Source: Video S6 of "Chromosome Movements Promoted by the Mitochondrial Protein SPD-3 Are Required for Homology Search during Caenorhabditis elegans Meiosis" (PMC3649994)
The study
The authors work on early meiosis in the germ line of the nematode Caenorhabditis elegans. They ask how chromosome ends attached to the nuclear envelope behave while homologous chromosomes look for each other, using mutants, RNAi by feeding, and live imaging of whole adult hermaphrodites immobilised with levamisole on agarose pads.

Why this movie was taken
It is the control for an RNAi experiment on the motor protein dynein (dhc-1). These worms were fed bacteria carrying the empty vector, so no gene is targeted. They express SUN-1::GFP (shown in grey), which labels SUN-1, a protein of the inner nuclear envelope that can gather into aggregates where chromosome ends attach. The field is the transition zone of the germ line, the region corresponding to leptotene and zygotene, with many nuclei in view. Single panel. Sections through the whole depth of the nuclei were taken every 5 s for 6 min; according to the methods, stacks were shown as maximum projections. No clock is printed. Scale bar 15 (unit not printed, presumably µm).

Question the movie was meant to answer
How is SUN-1::GFP distributed in these nuclei, and how does its signal behave over time, when no gene is knocked down?

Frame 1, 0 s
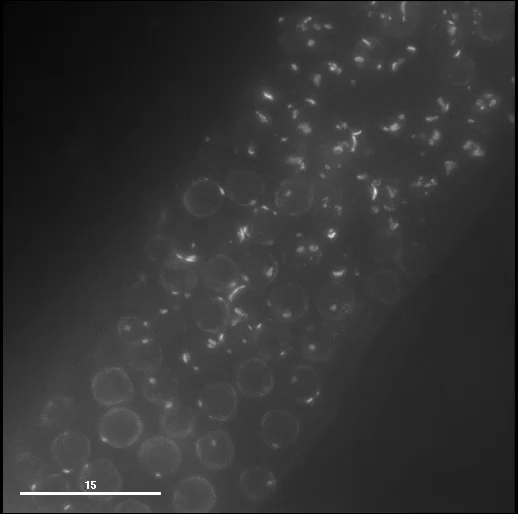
Germline nuclei here are in early meiosis, when each chromosome must find its homologue. From other work, one end of each chromosome, its pairing centre, attaches to SUN-1 in the inner nuclear membrane. SUN-1 binds the outer-membrane protein ZYG-12, which recruits dynein, so cytoplasmic microtubule forces can reach chromosomes inside an intact nucleus. At meiotic entry, CHK-2 and PLK-2 activity drives SUN-1 to gather at the attached ends (PMC9908027). SUN-1::GFP therefore reports these attachment sites, not the chromosomes themselves. Because empty vector leaves dynein untargeted, this worm sets the baseline for how aggregates move, meet and separate.

The nuclei already differ along the gonad. At one end, SUN-1 circles the envelope as a continuous rim, usually with only one or two foci. These nuclei may be just entering meiosis, or they may be just past this stage: in early pachytene a single last aggregate persists at the X chromosome's pairing centre (PMC3591285). Without chromatin staining the frame cannot decide. Toward the other end, SUN-1 is concentrated in bright foci, clustered patches and curved plaques, and most rims are too faint to see, though the contrast exaggerates the rim's loss. The largest patches probably hold several chromosome ends, and spots that appear inside a ring probably lie on its upper or lower surface, flattened by projection. One frame cannot show movement.

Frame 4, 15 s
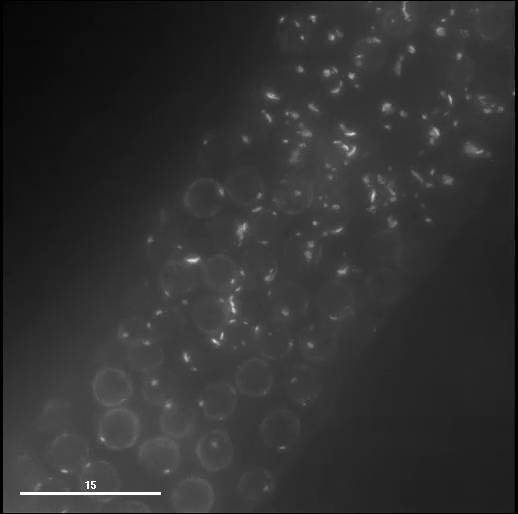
The meiotic nuclei are moving their SUN-1 aggregates along the envelope within seconds, probably because dynein pulls the attached chromosome ends through ZYG-12. The nuclei themselves stay in place, so the worm's movement cannot explain this. Among the nuclei rich in aggregates, one patch travels roughly 2 µm in 15 s, and two side-by-side patches swing to lie one beyond the other between 5 and 10 s.

Aggregates also regroup. One stretched cluster gathers into a single compact bar by 10 s, while an arc elsewhere becomes a beaded row, suggesting that it contains several units. This probably brings chromosome ends together and lets them part again, though projection can make aggregates at different depths appear to touch. A plaque's change between round patch and thin bar may only mean it is seen face-on or edge-on.

Toward the end with continuous rims, most single foci hardly move, suggesting that the large excursions come with the aggregated state.

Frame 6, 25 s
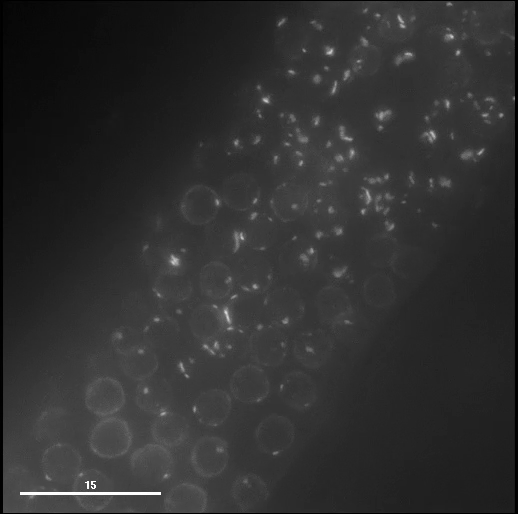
The attached chromosome ends keep moving and regrouping, probably as dynein and elastic drag from the chromosomes pull against each other. All the nuclei drift by up to about 1 µm, unlike before, so only motion relative to neighbouring nuclei counts here.

Grouping appears reversible. A beaded row of SUN-1 becomes one straight bar, whereas a fuzzy patch resolves into a long bar with a shorter one beside it. Two plaques forming a V part into separate patches by 25 s. In a nucleus crowded with aggregates, spots line up into a beaded row beside a curved plaque. Another bar bends into an arc at 20 s and is a compact patch by 25 s, which could be one plaque swinging from edge-on to face-on rather than reassembling.

Most single foci keep their place on continuous rims, but one slides about 1 µm within its nucleus in 5 s, then stops. Continuous-rim nuclei can therefore move their foci too, probably less often.

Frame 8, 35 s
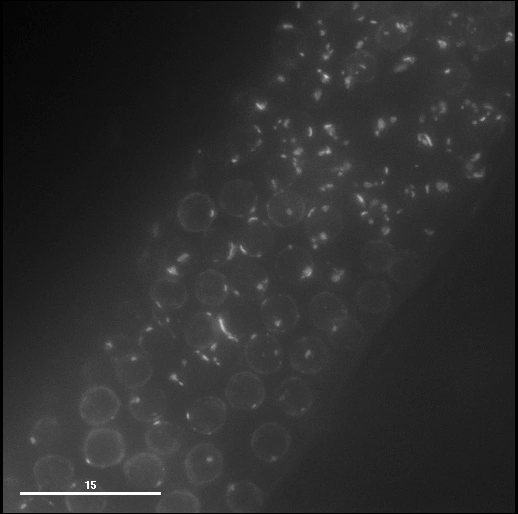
Chromosome ends in aggregate-rich nuclei keep meeting and parting, so these associations seem to last only seconds to tens of seconds. The clearest parting is in a nucleus at the gonad's edge: one compact SUN-1 patch becomes two-lobed at 30 s and is two patches nearly 2 µm apart at 35 s. Over the same 10 s, a neighbouring nucleus gathers several spots into one compact patch. Elsewhere a long bar becomes continuous with a small spot at its tip, forming a curved plaque about 3 µm long that follows the envelope. Probably dynein pulls grouped ends in different directions, testing pairings without committing them.

Not every parting separates joined ends. Two side-by-side bars move about 1 µm apart, but one now lies along a neighbouring nucleus's rim, so they probably belonged to different nuclei.

The tissue drifts another micrometre or so. Most foci on continuous rims ride with their nuclei, though a few shift about half a micrometre.

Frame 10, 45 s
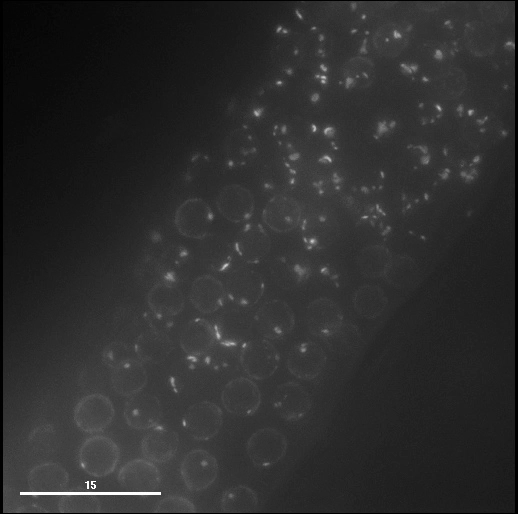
Chromosome ends are still being pulled into and out of groups, and even the largest grouping so far proves temporary. The 3 µm SUN-1 plaque, seen joining up earlier, breaks into shorter pieces by 40 s and by 45 s is two bars set at an angle along the same envelope. It was therefore probably several aggregates sharing a path, not one fused unit. A compact patch elsewhere scatters into a short chain over the same 10 s. The two patches in the gonad-edge nucleus hold their spacing until 40 s, then lie nearly 3 µm apart at 45 s; such stop-and-go motion would fit intermittent dynein pulling against chromosome drag.

Nuclei with continuous rims join in more than first suggested. Allowing for about 0.8 µm of tissue drift, a central focus in one shifts about 1 µm toward its rim within 5 s, then stays. Sites on continuous rims can thus probably be pulled too, even where little of the SUN-1 is in aggregates.

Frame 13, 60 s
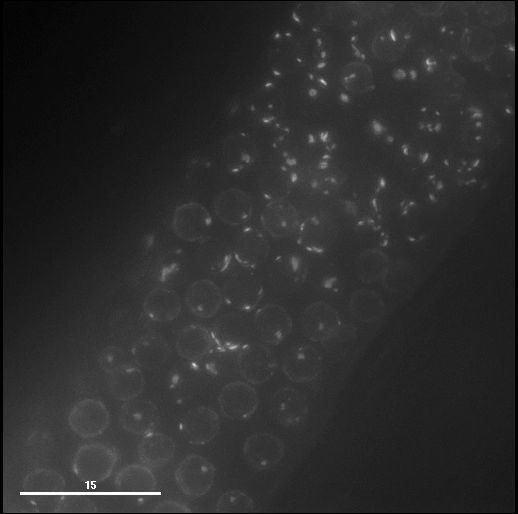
Chromosome ends keep changing partners, and several groups now reshape along the envelope rather than simply scattering. In one nucleus a clump of SUN-1 aggregates flattens over about 10 s into a beaded plaque hugging a faint rim, as expected if its units slide within the nuclear membrane; some rotation into edge-on view could add to this. On a neighbouring envelope, a bar slides roughly 1 µm along the rim and lengthens.

Elsewhere, a lobed cluster splits within 5 s into patches about 2 µm apart, and a curved plaque resolves into two compact ones by 55 s. The widely separated pair near the gonad edge appears to come back together as one elongated cluster by 60 s, though I cannot be certain of their identity. Such returns would fit elastic chromosomes opposing dynein.

The two angled bars keep their arrangement for most of this time, so some groupings last longer than others. Allowing for roughly 0.6 µm of tissue drift, most foci on continuous rims barely move.

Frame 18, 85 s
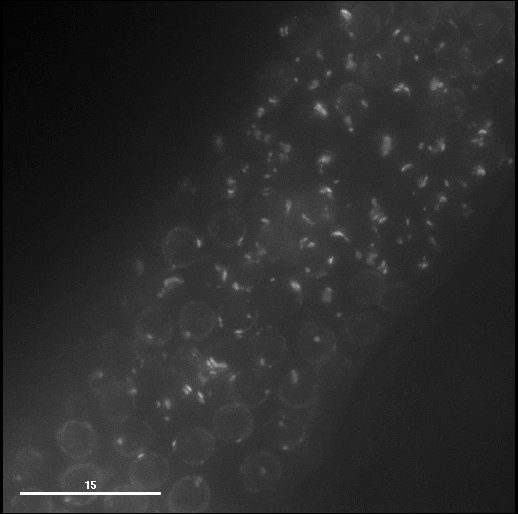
Chromosome ends continue to gather and part, while the control gonad itself remains nearly still until 80 s. The angled SUN-1 bars seen earlier collapse into a compact bright patch by 70 s, flatten into a bar by 75 s, and begin opening again at 80 s. In an aggregate-rich nucleus, several side-by-side patches become one compact patch by 70 to 75 s, then resolve into two short parallel bars. Elsewhere, two patches about 1.4 µm apart touch at 65 s and separate again by 75 to 80 s. The compact forms are thus probably packed units that keep their identity, with dynein pulling and chromosome elasticity as likely opposing forces.

Another large patch joins a neighbouring spot by 70 s and stays together through 80 s, so lifetimes vary. Most foci on continuous rims hardly move.

Between 80 and 85 s all the nuclei jump about 2.3 µm, mainly along the gonad, probably through a body twitch. Focus may also have shifted, so rearrangements and fainter rims at 85 s are not safely attributable to SUN-1 behaviour.

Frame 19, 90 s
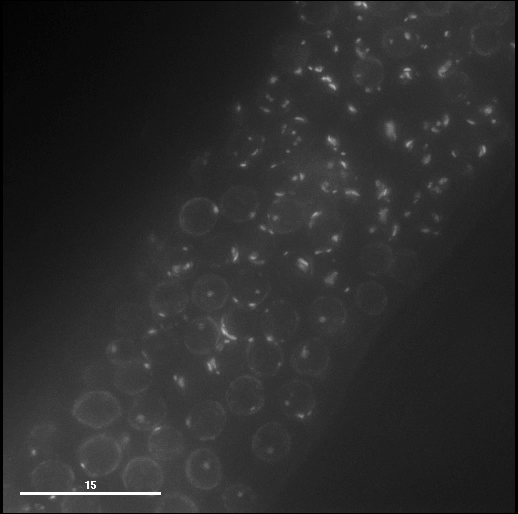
The gonad is still being displaced, so little of this interval's motion can be credited to dynein. The nuclei spring back along the gonad, by roughly 3 µm in the continuous-rim half but only about 2 µm among the aggregate-rich nuclei. The tissue is therefore being compressed lengthwise, probably because the body wall is contracting. Some rims look oval, which could reflect that strain or movement during the stack.

Many rims that had dimmed at 85 s are clear again, so that dimming was a focus or motion effect rather than SUN-1 leaving the envelope.

Within their nuclei, some aggregates appear to regroup. A stack of short bars becomes a curved plaque about 3 µm long, and two parallel bars now lie nearly end to end. Chromosome ends sliding along the membrane could do this, but nuclear rotation could too. In one continuous-rim nucleus the focus moves from near the rim to the centre, probably for the same reasons. Another nucleus keeps its focus at the same point on its rim, so passive displacement does not dislodge every attachment site.

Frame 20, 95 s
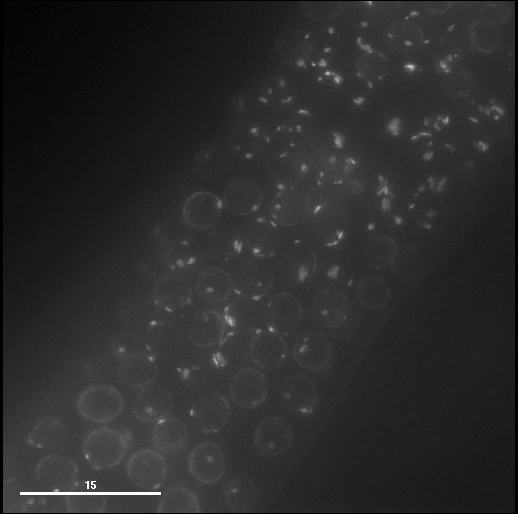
With the gonad settling, chromosome-end movement can be read again. Most nuclei now drift together by only about 0.7 µm with little further shear, and many foci on continuous rims keep their positions, including one still fixed at the same point on its rim.

Aggregate-rich nuclei do much more. The 3 µm curved plaque contracts within 5 s into a shorter, lumpy cluster, a stack of bars packs into one bright bar, and a compact patch elsewhere gives way to an arc about 2 µm long. Another patch moves roughly 1.5 µm against the drift while its neighbour simply rides along. A spot and a beaded bar also close to near contact. Because nearby nuclei are not displaced similarly, intermittent dynein pulling is again the likely driver.

One sharp bar becomes a broad, faint patch, probably a flat SUN-1 plaque turning from edge-on to face-on rather than losing SUN-1; a focus change could contribute.

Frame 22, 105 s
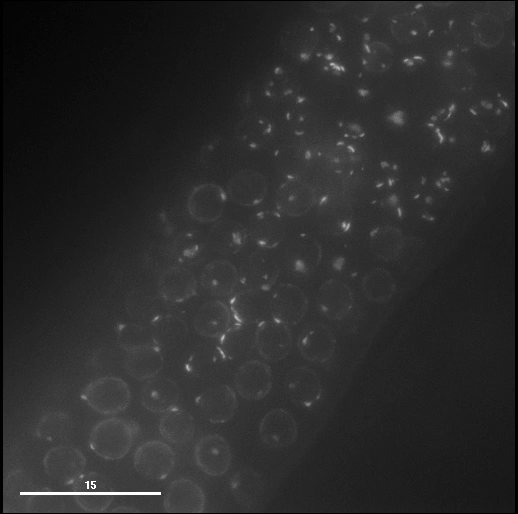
Chromosome ends that had packed together now mostly spread apart again, so tight grouping remains temporary. In one aggregate-rich nucleus, a stacked SUN-1 cluster loosens by 100 s and becomes separate spots and bars by 105 s. A curved plaque with a bright end condenses into one bar, then shows two short parallel bars. The cluster that packed at 95 s also opens into bars strung along the envelope. Dynein pulling the units along separate paths would explain this, although nuclear rotation may alter their apparent shape. One large face-on patch stays intact, again showing unequal lifetimes.

Among continuous-rim nuclei, one focus shifts about 1.5 µm from the centre to the rim between 100 and 105 s, more than the tissue's roughly 1 µm drift over the whole interval. A focus also becomes visible on an oval nucleus's rim by 100 s, and by 105 s the envelope tapers to a point there. The site is probably being pulled outward, as in other work where moving aggregates bulge the nuclear membrane (PMC2991264), though the tissue's contraction had already made this nucleus oval. The focus probably slid or rotated into view, since one 5 s step cannot establish new SUN-1 assembly.

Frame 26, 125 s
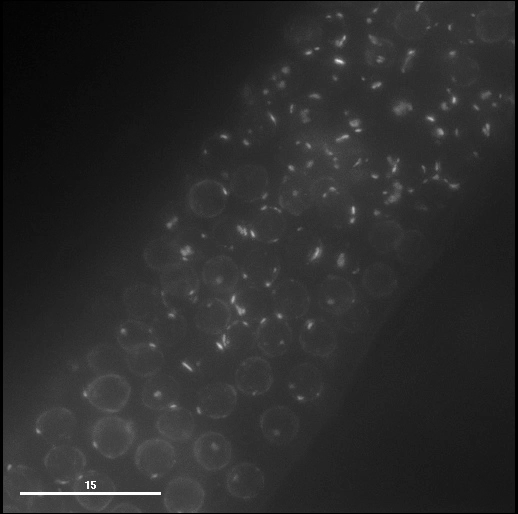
Chromosome ends remain mobile and groups keep rearranging, while the gonad drifts only about 0.5 µm. In one nucleus a rounded SUN-1 patch travels roughly 2 µm by 120 s, sharpening into a bar, then nearly stops; a patch beside it moves little, so local pulling, probably by dynein, explains this better than drift.

Regrouping runs both ways. Two parallel bars merge into a broad patch at 115 s and emerge as a bar and spot end to end, probably sliding along the envelope. A string consolidates into a bar, lengthens by 120 s, then separates into pieces about 1.8 µm apart. The large patch that earlier stayed intact becomes two-lobed at 110–115 s and broadens again, so it too probably contains several units.

The tapered continuous-rim nucleus stays pear-shaped with its focus at the point through about 115–120 s and is rounding up by 125 s, as if a pull on that attachment site were being released, although relaxing tissue strain could contribute. Most continuous-rim foci hold position; one slides about 1 µm along its rim. Nuclei newly clear at 125 s probably reflect a depth change.

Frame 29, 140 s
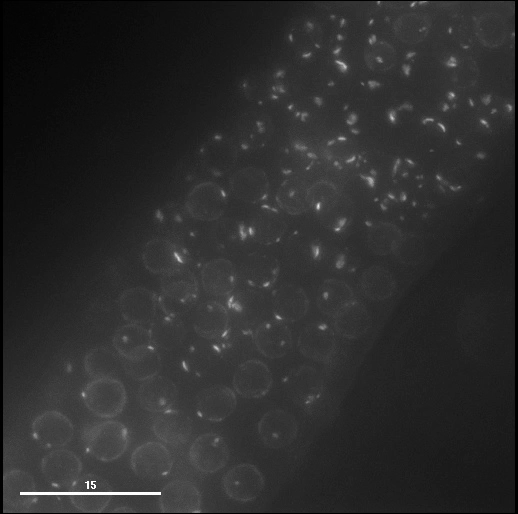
Chromosome ends keep assembling and dispersing, and the patch noted as long-lasting finally gives way. Broad and single until 130 s, by 135 s it is two patches about 1.5 µm apart, supporting the view that it held several units. A lumpy SUN-1 cluster nearby scatters into separate spots by 140 s. Elsewhere, two bars come to lie almost end to end along a curved path, probably their envelope.

One faint-rimmed nucleus shows a sequence suggesting tension: small aggregates become a thin line almost 2 µm long at 130 s, which shortens to a bright spot at one end by 140 s. Dynein may have drawn linked ends out until the trailing ones caught up, although a plaque tilting edge-on could look similar.

Several continuous-rim nuclei also move their foci 1–1.6 µm, one from centre to rim between 135 and 140 s. Tissue drift is only about 0.5 µm and the directions differ, so these nuclei are more mobile than earlier intervals suggested, through local pulling or nuclear rotation.

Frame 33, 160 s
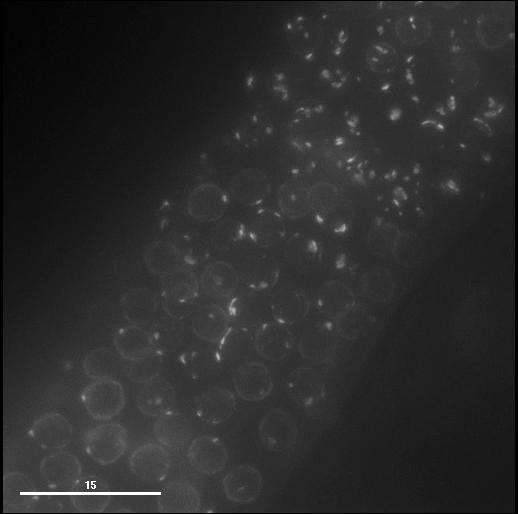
Chromosome ends mostly gather here, and because the gonad drifts only about 0.2 µm, nearly all of the movement is local. One SUN-1 bar and a beaded arc about 1.5 µm away close up by 155 s and form a single compact patch at 160 s. A chain elsewhere condenses by 150 s and stays a lumpy patch. Spots among the more continuous rims instead string into a curved line about 3 µm long by 155–160 s, probably ends sliding along one envelope as dynein pulls.

The two bars that came nearly end to end separate slightly at 150 s, then close again. They may remain linked, although a shared path would look similar. A 2 µm bar shortens only after 150 s, through contraction, break-up or tilting.

One continuous-rim nucleus shows its focus shifting about 1.4 µm from rim to centre, and another shows two foci in place of one. Local pulling or nuclear rotation could explain either, so the second need not be a split.

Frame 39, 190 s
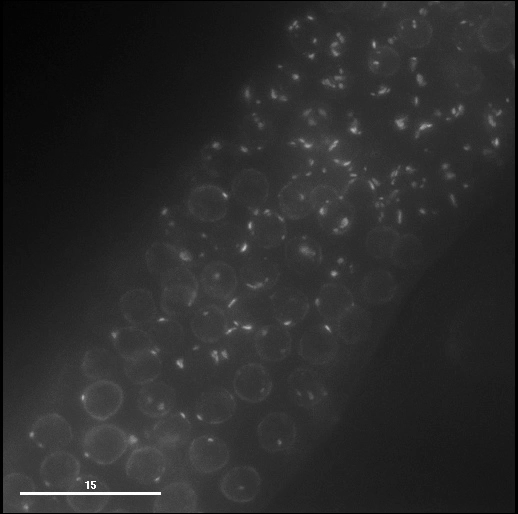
Chromosome ends now part more than they gather, and because the gonad barely drifts (0.2–0.4 µm), the motion is local. The clearest case suggests a lasting link: one SUN-1 arc becomes two patches about 1.5 µm apart at 165 s, rejoins at 170 s, parts again at 175 s, and from 180 s is a single bar. Elastic connections between ends could pull them back against dynein, although a shared path or a bending plaque could look similar.

In another nucleus a patch travels roughly 3 µm in 10 s, then moves less than 1 µm over the next 15 s, as intermittent dynein pulling would produce.

The 3 µm curved string is already loosening at 165 s and is broken by 170 s, its pieces then reshaping into separate bars and rows, so it lasted only 10–15 s. A compact patch held until 170 s, broadens, then yields scattered spots from 180 s, while another stays largely intact for the full 30 s.

Most continuous-rim foci keep their positions. Faint rims around some large patches indicate that those nuclei retain dispersed SUN-1.

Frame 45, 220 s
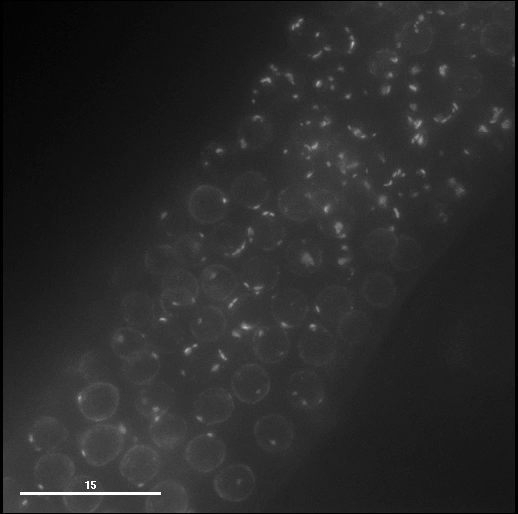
Chromosome ends both gather and disperse in this interval, and because the gonad drifts only about 0.3 µm, the larger movements are local. In one aggregate-rich nucleus the whole cycle is visible: a beaded SUN-1 row packs into a compact patch by 200 s, holds until 210 s, then opens into separate spots. Dynein probably slides the units together and apart along the membrane.

Elsewhere, a patch and a bar about 2.3 µm apart close to roughly 1.5 µm between 200 and 205 s, then stay side by side to 220 s, so a quick approach can give a lasting association. They never fuse, and could belong to neighbouring nuclei. Two large patches on faint-rimmed nuclei persist for the full 30 s.

By 220 s, several nuclei near the gonad edge have their aggregates strung in arcs that trace the envelope, as membrane-bound attachment sites should. Most continuous-rim foci stay put, but by 210 s one such nucleus is drawn into a point with a bright focus at its tip, and it stays so to 220 s. No body twitch accompanies this, so a local outward pull on that site is the likelier cause.

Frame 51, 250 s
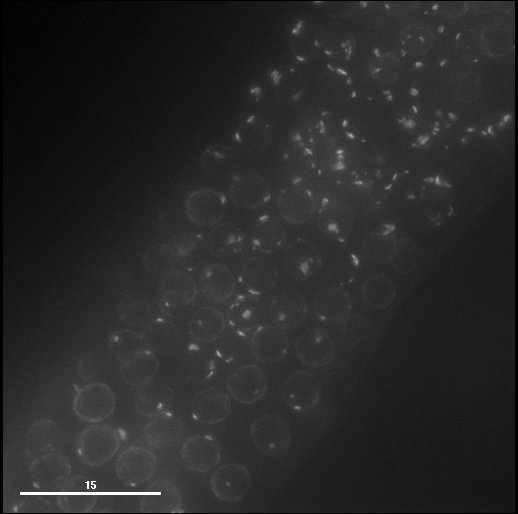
Chromosome ends again gather in some nuclei while dispersing in others, and tissue drift of only about 0.4 µm leaves the larger movements local. Near the gonad edge, a beaded SUN-1 arc condenses into two compact patches by 235 s. These stay separate to 250 s, widening slightly to about 2.6 µm, so gathering need not end in one group. A compact patch in another aggregate-rich nucleus does the reverse, stretching into an arc over 2 µm long by 240 s and parting into two bars by 250 s. Dynein sliding the ends along the membrane would explain both, although nuclear rotation may alter the outlines.

Two large patches on faint-rimmed nuclei still persist; one has kept essentially one group, with brief loosening, since about 35 s, so some associations far outlast the usual tens of seconds.

The most telling event is in a continuous-rim nucleus. A focus appears on its rim at 245 s, and at 250 s SUN-1 extends about 0.9 µm outward as a narrow spike. A local force is probably pulling the envelope out at that site, most likely dynein acting through ZYG-12. A neighbouring nucleus still holds a focus at its drawn-out tip, while most other rim foci stay fixed.

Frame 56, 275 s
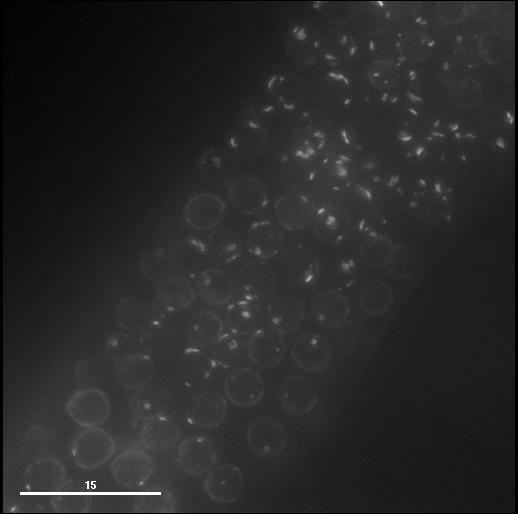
Chromosome ends stay grouped in several nuclei until about 265 s, then many rearrange within one 5 s step. Near the gonad edge, the two compact SUN-1 patches present since 235 s hold for about 30 s before opening into separate spots and bars by 270 s. Elsewhere, aggregates string into a beaded arc over 3 µm long by 265 s, which breaks by 270 s into a compact patch and scattered spots. Nearby, dispersed spots gather into clumps over the same step. Opposite outcomes fit independent dynein pulling in each nucleus.

The envelope spike recoils: its SUN-1 tip is about 0.8 µm out at 260 s, nearly back on the rim by 265–270 s and faded by 275 s, so the pull was brief and the envelope elastic. Beside the neighbouring pointed nucleus the bright focus lies about 1 µm beyond the rim at 255–270 s and fades by 275 s. It may sit on a thin envelope extension, or on another nucleus at a different depth.

Not all groups turn over: two beads form a curved bar by 255 s that lasts to 275 s. Of the two large, long-lived patches, one persists, while the other becomes a bar near its rim, probably sliding or turning edge-on rather than disassembling. Tissue drift is under 1 µm, and most continuous-rim foci barely move.

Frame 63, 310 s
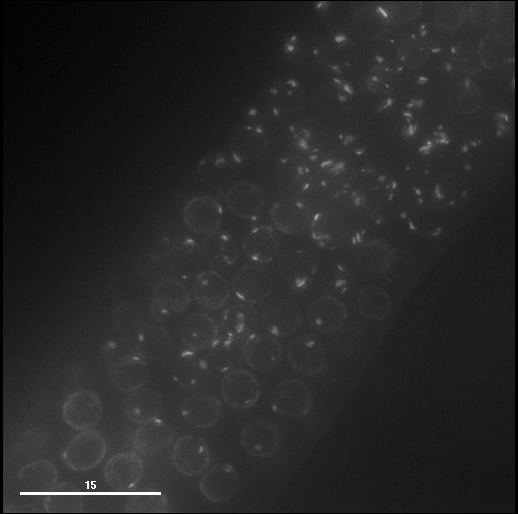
Chromosome ends stay grouped in several nuclei for 15-25 s, then regroup quickly, while tissue drift is only about 0.4-0.8 µm. Beside a continuous-rim nucleus, a large SUN-1 patch holds as one mass until 290 s, loosens into lobes by 300 s, and by 310 s lies with a neighbouring bar in an arc almost 3 µm long. The arc follows the envelope, so the packed units probably slid out along the membrane under dynein pulling; rotation to edge-on could add to this.

Elsewhere, spots string together by 280 s, stay close together, draw into a narrow row about 3 µm long at 305 s, then separate into two clumps at 310 s. A neighbouring compact patch keeps its form until 305 s and opens in that same step, perhaps by chance.

Several continuous-rim nuclei shift their foci 1-1.8 µm, one from the centre toward the rim, while others keep theirs fixed. Continuous-rim nuclei therefore vary in mobility, through local pulling or rotation.

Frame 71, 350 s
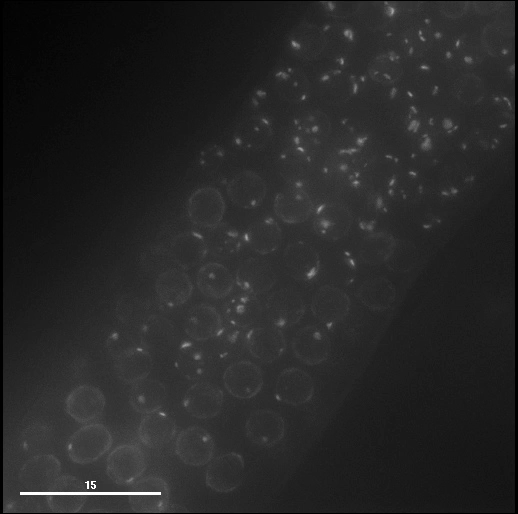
Chromosome ends remain mobile through 350 s, while tissue drift adds only about 1 µm. Among the aggregate-rich nuclei a typical 5 s displacement is now about 0.25 µm, against 0.35 µm in the first 80 s, but moves of more than 1 µm still occur, so motion has eased modestly rather than stopped. The movie does not say why.

The 3 µm arc beside a continuous-rim nucleus comes apart within 5 s. Its upper bar then keeps its place, while the lower pieces spread by 325 s and regroup into a broad patch from 335 s, so dynein probably pulls units on one envelope independently.

One large SUN-1 patch shows as two parallel bars at 325-335 s and is compact again by 345 s, supporting packed units that keep their identity. Elsewhere a row becomes a round patch within 5 s, by gathering or by turning face-on.

The remaining long-lived patch slides about 1 µm along its rim yet stays together, so durable groups can also move. Most continuous-rim foci hold position. With dynein untargeted, the baseline is therefore rim foci that mostly stay put, and aggregates that continually move, join and part.

